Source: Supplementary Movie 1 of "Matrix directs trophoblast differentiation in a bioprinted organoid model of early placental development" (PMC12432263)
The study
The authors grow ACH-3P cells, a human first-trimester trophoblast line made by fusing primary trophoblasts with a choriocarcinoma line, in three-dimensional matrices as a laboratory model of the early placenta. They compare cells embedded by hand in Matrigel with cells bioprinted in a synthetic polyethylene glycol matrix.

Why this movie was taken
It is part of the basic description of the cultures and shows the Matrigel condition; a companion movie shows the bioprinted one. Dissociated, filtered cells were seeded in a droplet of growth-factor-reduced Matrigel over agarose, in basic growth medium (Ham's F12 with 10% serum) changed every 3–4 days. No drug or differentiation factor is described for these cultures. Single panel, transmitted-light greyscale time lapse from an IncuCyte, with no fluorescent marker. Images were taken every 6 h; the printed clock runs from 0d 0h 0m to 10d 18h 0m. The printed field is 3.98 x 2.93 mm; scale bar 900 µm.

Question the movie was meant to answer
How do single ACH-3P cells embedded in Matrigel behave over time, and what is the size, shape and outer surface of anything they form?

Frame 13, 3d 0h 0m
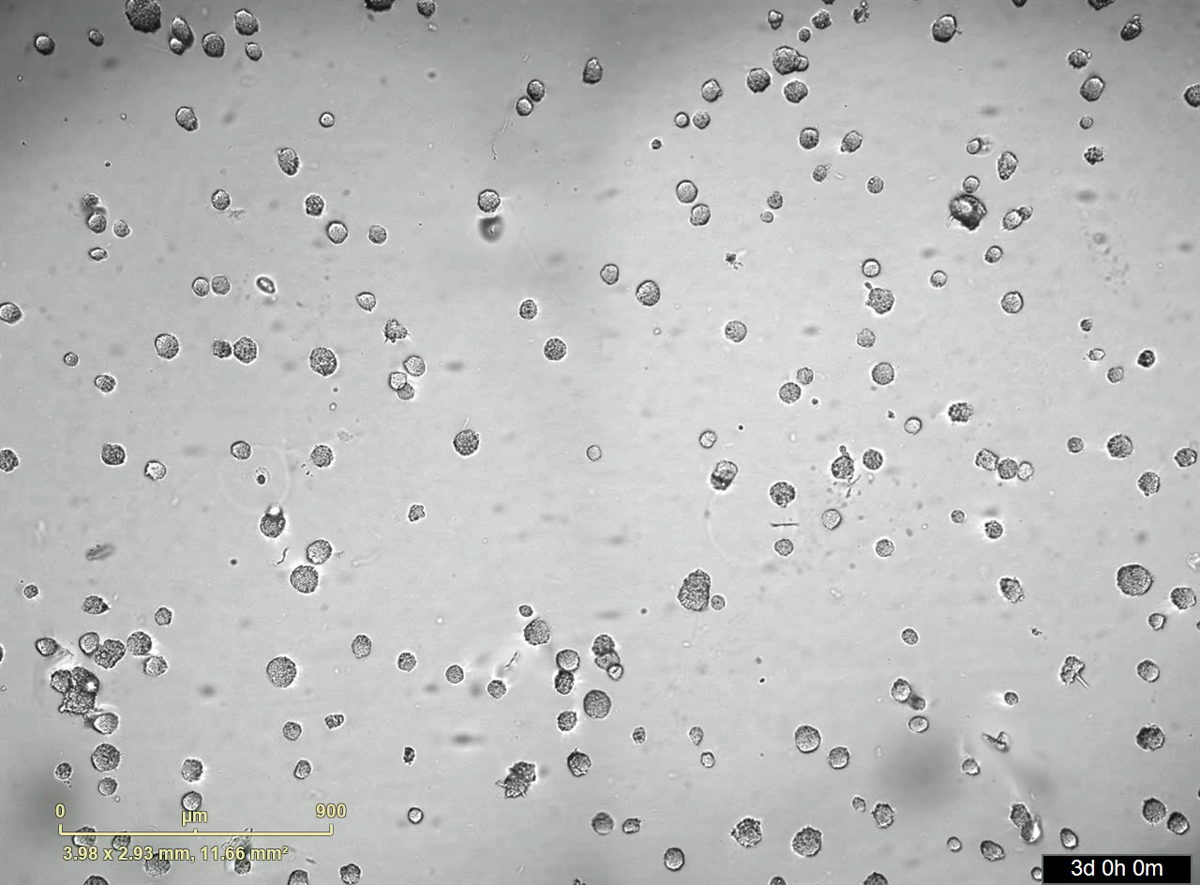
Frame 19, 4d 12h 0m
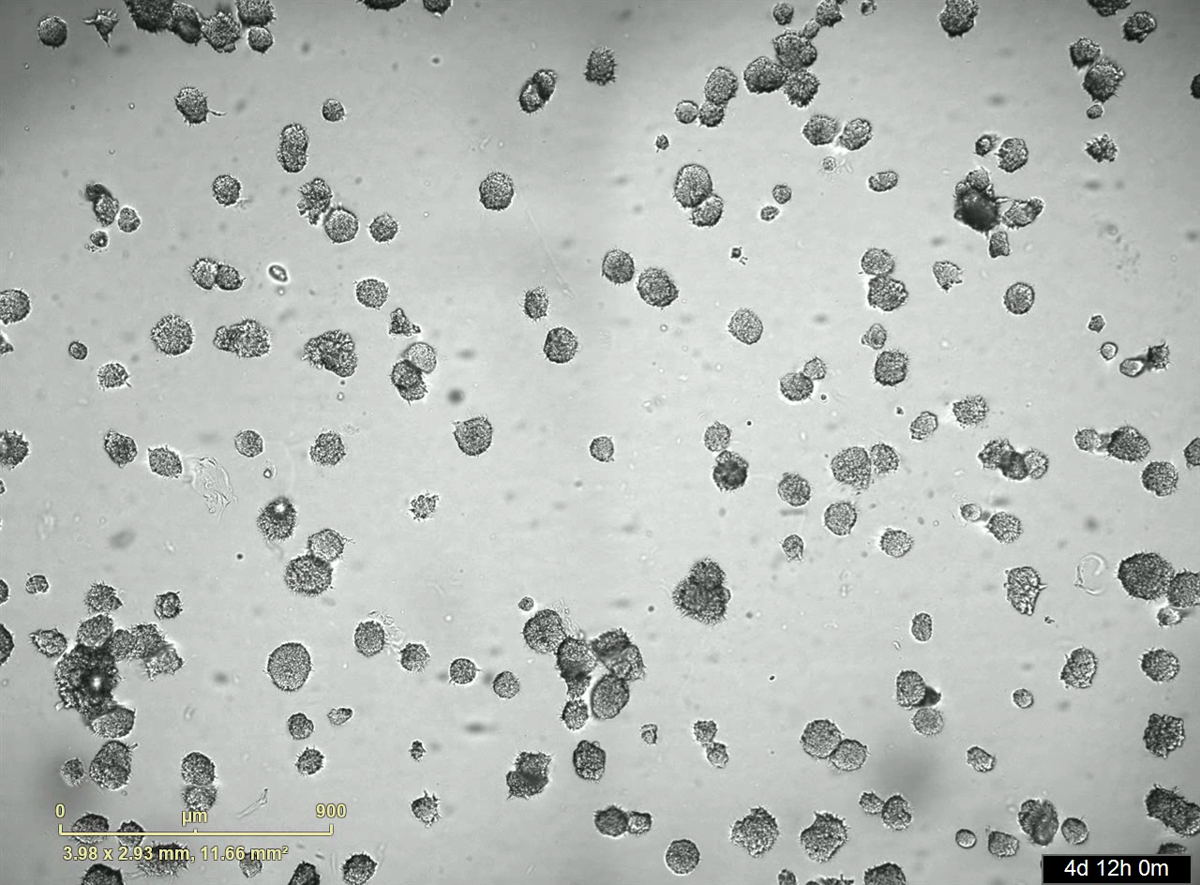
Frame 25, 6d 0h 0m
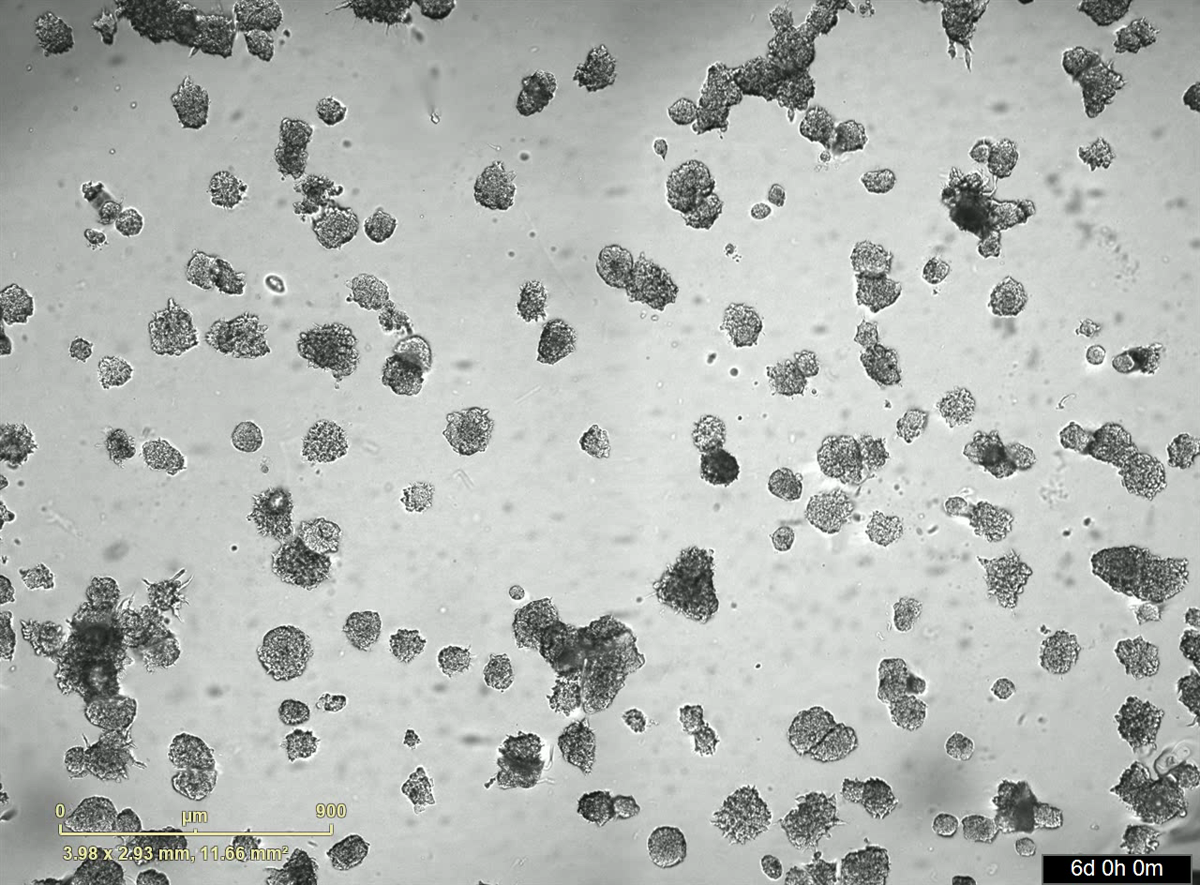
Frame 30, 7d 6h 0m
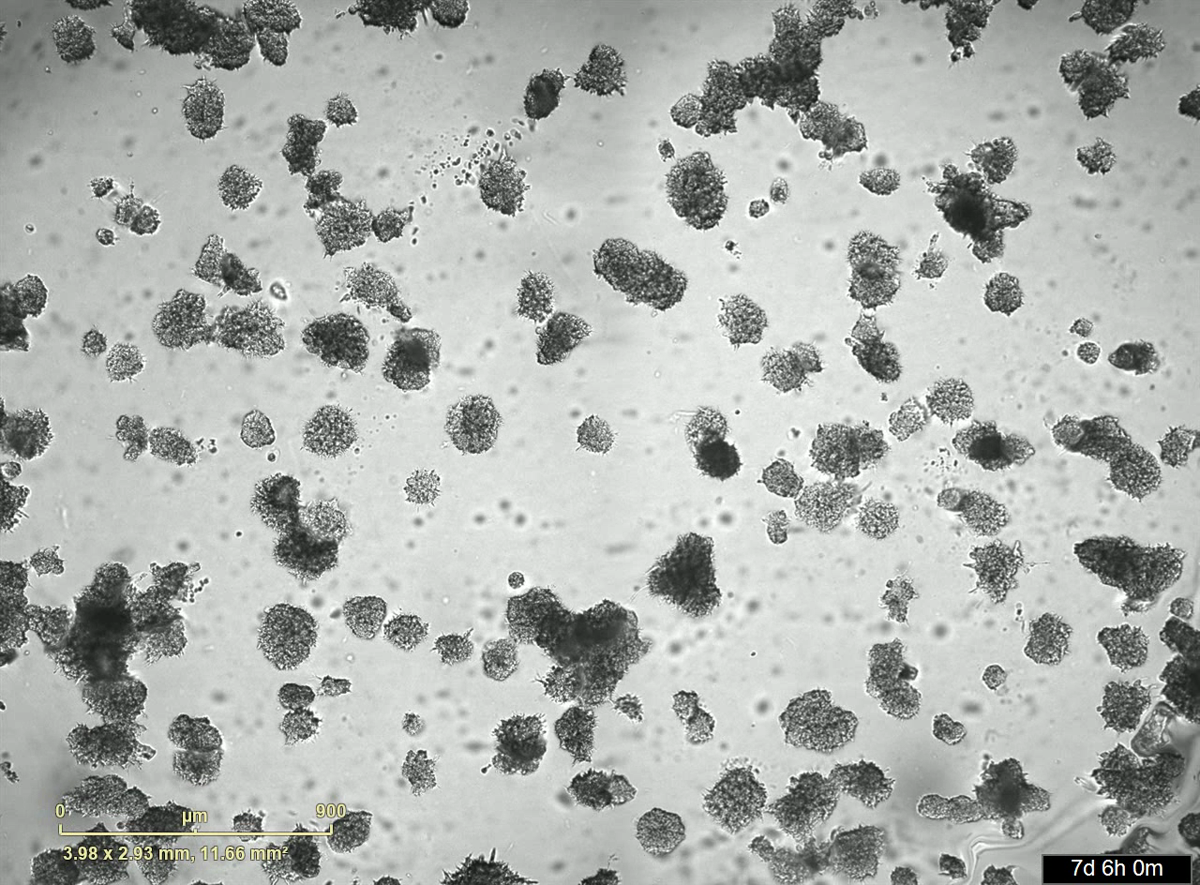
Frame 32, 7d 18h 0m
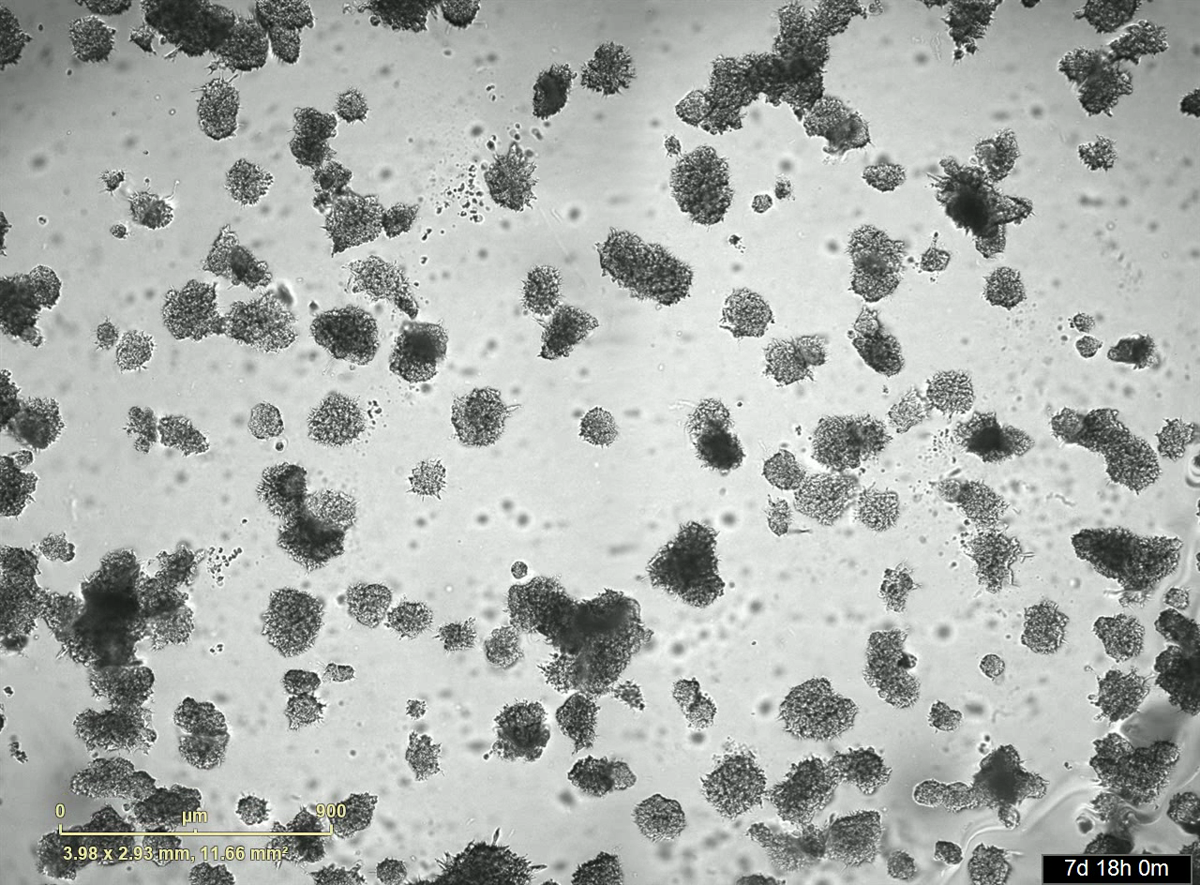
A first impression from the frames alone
Field-wide spike retraction within 6 h, three times, at clock times likely to be medium changes. Seen: colonies that were knobbly or spiky become smoother within one 6 h interval at 3d 0h, 6d 0h and 10d 0h. Cell texture stays sharp, and tracked outlines narrow at days 6 and 10 (about 2% and 8%, spikes included). Spikes later return. The day-10 event is the strongest. My notes record fresh bubbles in the companion culture at the same clock times, which fits the stated 3-4 day medium schedule. Known: serum lipids can activate Rho and actomyosin in many cells, and cooling or shaking can also retract protrusions. Inference: the spiky surface is a reversible state set partly by time since feeding, so surface form scored at one time point could depend on when the culture was fed. The background does not mention this.

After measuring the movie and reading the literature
Feeding placenta-like cell balls may retract their spikes
In one Matrigel well, clusters of placental cells lost about a third of their spikes within six hours at days 6 and 10, and probably also at day 3, each time as new bubbles in a companion well suggested that fresh medium had been added, and the spikes partly or fully grew back.

No feed log, sham removal, inhibitor, z-stack or second Matrigel well exists, so cause and mechanism are untested. What follows describes one field of one well.

ACH-3P colonies in Matrigel become covered in fine projections. The paper calls these pseudopodia and finds them consistent with an extravillous trophoblast character; in this line pseudopodia are commoner on HLA-G-positive cells. The movie suggests that this surface is partly reversible.

Between frames 24-25 and 40-41 colonies lose spikes in one 6 h step; a similar step occurs at 12-13. Spikes per 100 px of perimeter fall by 42%, 34% and 36% at days 3, 6 and 10, the three largest falls of 34 intervals. Paired outlines smooth in 81% of 98 colonies at day 3 and 81% of 67 at day 6, but at day 10 only 27 could be matched and the fall was not significant. There the case rests on spike counts, with fewer spikes in 73% of 92 tiles, and on area, which drops to 0.83-0.88. Spikes regrow over one to two days, incompletely by the end.

Defocus is unlikely at days 6 and 10: interior texture is unchanged, whereas blur that copies the loss would cut it by roughly half. Day 3 is insecure, because streaks vanish and texture rises in the same frame.

Timing points to feeding. New bubbles appear in the bioprinted companion at frames 13, 25 and 41, at intervals of 3, 3 and 4 days, as the Methods state. Two bubble-free shifts give no fall in paired outlines, though the global count dips slightly, by 0.05-0.06. I infer that medium change, including handling, is the trigger. That solutes rather than cooling are responsible rests only on low counts lasting beyond one frame. At day 10 the Matrigel field also contracts by 1.6-1.8%, so matrix mechanics may contribute.

Bioprinted colonies have no spikes to test. Their area is lowest at days 3 and 10, slightly and under bubbles, but not at day 6.

Nothing I read in the paper reports this; Fig. 1a shows one colony smooth at day 7 and spiky at day 11, without feed times. Nearest in print, serum deprivation induces pseudopodia in a cancer line, and medium exchange alone disturbs other cultures. This is a new case of a known kind, useful as a caution about when surface form and area are scored.

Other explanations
1. Focus or illumination. For: real change at day 3; no z-stack, and Gaussian blur is only a stand-in for a shifted focal plane. Against at days 6 and 10: texture holds, colony area falls, a spindle leaves a stub. Sole cause at days 6/10: 0.06; contributor at day 3: 0.6.
2. Cooling or shaking without a composition effect. For: always accompanies feeding; small count dips at both bubble-free shifts. Against: those dips are small, paired outlines do not fall, low counts outlast 6 h. About 0.3.
3. Physical change of the gel. For: 1.6-1.8% field contraction at day 10, absent in the bioprinted gel; could be gel change or pulling by colonies. Against: explains about 3.4% of a 12-17% area fall; scale at day 6 near 1 (0.9975, 1.0000). Sole cause 0.07; contributor at day 10, 0.4.
4. pH, glucose or waste reset rather than serum lipids: not distinguishable here.
5. Spontaneous protrusion cycling. Against: synchronous and aligned with bubbles. About 0.03.
6. Segmentation error. For: first global score missed the events. Against: visible by eye, plus counts and areas from other masks. About 0.02.

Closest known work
Nearest: PMC1064074 (opened in passages). Serum deprivation of MDA-MB-435 cells lowers RhoA, raises Rac1 and induces pseudopodia and invadopodia. Same: protrusions depend on medium state. Differs: single cancer cells, deliberate deprivation; no reversal by fresh serum in passages read.
PMC6699694 (opened): medium exchange alone transiently breaks barrier function in brain endothelial/astrocyte co-cultures. Same: feeding perturbs. Differs: cells and readout.
PMC2263055 (opened): HLA-G-positive ACH-3P cells have more pseudopodia. Same line; no feed dependence in passages read.
PMC13768457 (opened): MDA-MB-231 spheroid protrusions extend, retract and merge. Differs: gradual, not linked to feeding.
PMC3938721 (opened): RhoA/mDia2 in ovarian spheroids; mechanistic lead only.
Left as new: synchronous, repeated spike loss at probable feeds in 3D trophoblast colonies. Ten searches found no report of it; they cover open titles and abstracts only.

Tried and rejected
The first global thin-pixel score missed days 6 and 10 and was dominated by background streaks before frame 13; replaced by paired colonies and counted spikes. Its darkness threshold failed on the bioprinted background; a low-pass mask was used. A check gave no output and was rerun as 17. Companion shifts of 70-87 px at frames 25, 27, 29, 41 and 42 are repositioning; the dark-pixel rise at frame 29 (6,176 to 12,600) comes with a shift and no new bubbles, so it is not counted as a feed. An earlier wording, that bubble-free shifts leave spikes untouched, was too strong and is withdrawn. 'No drop in bioprinted area' was likewise narrowed.

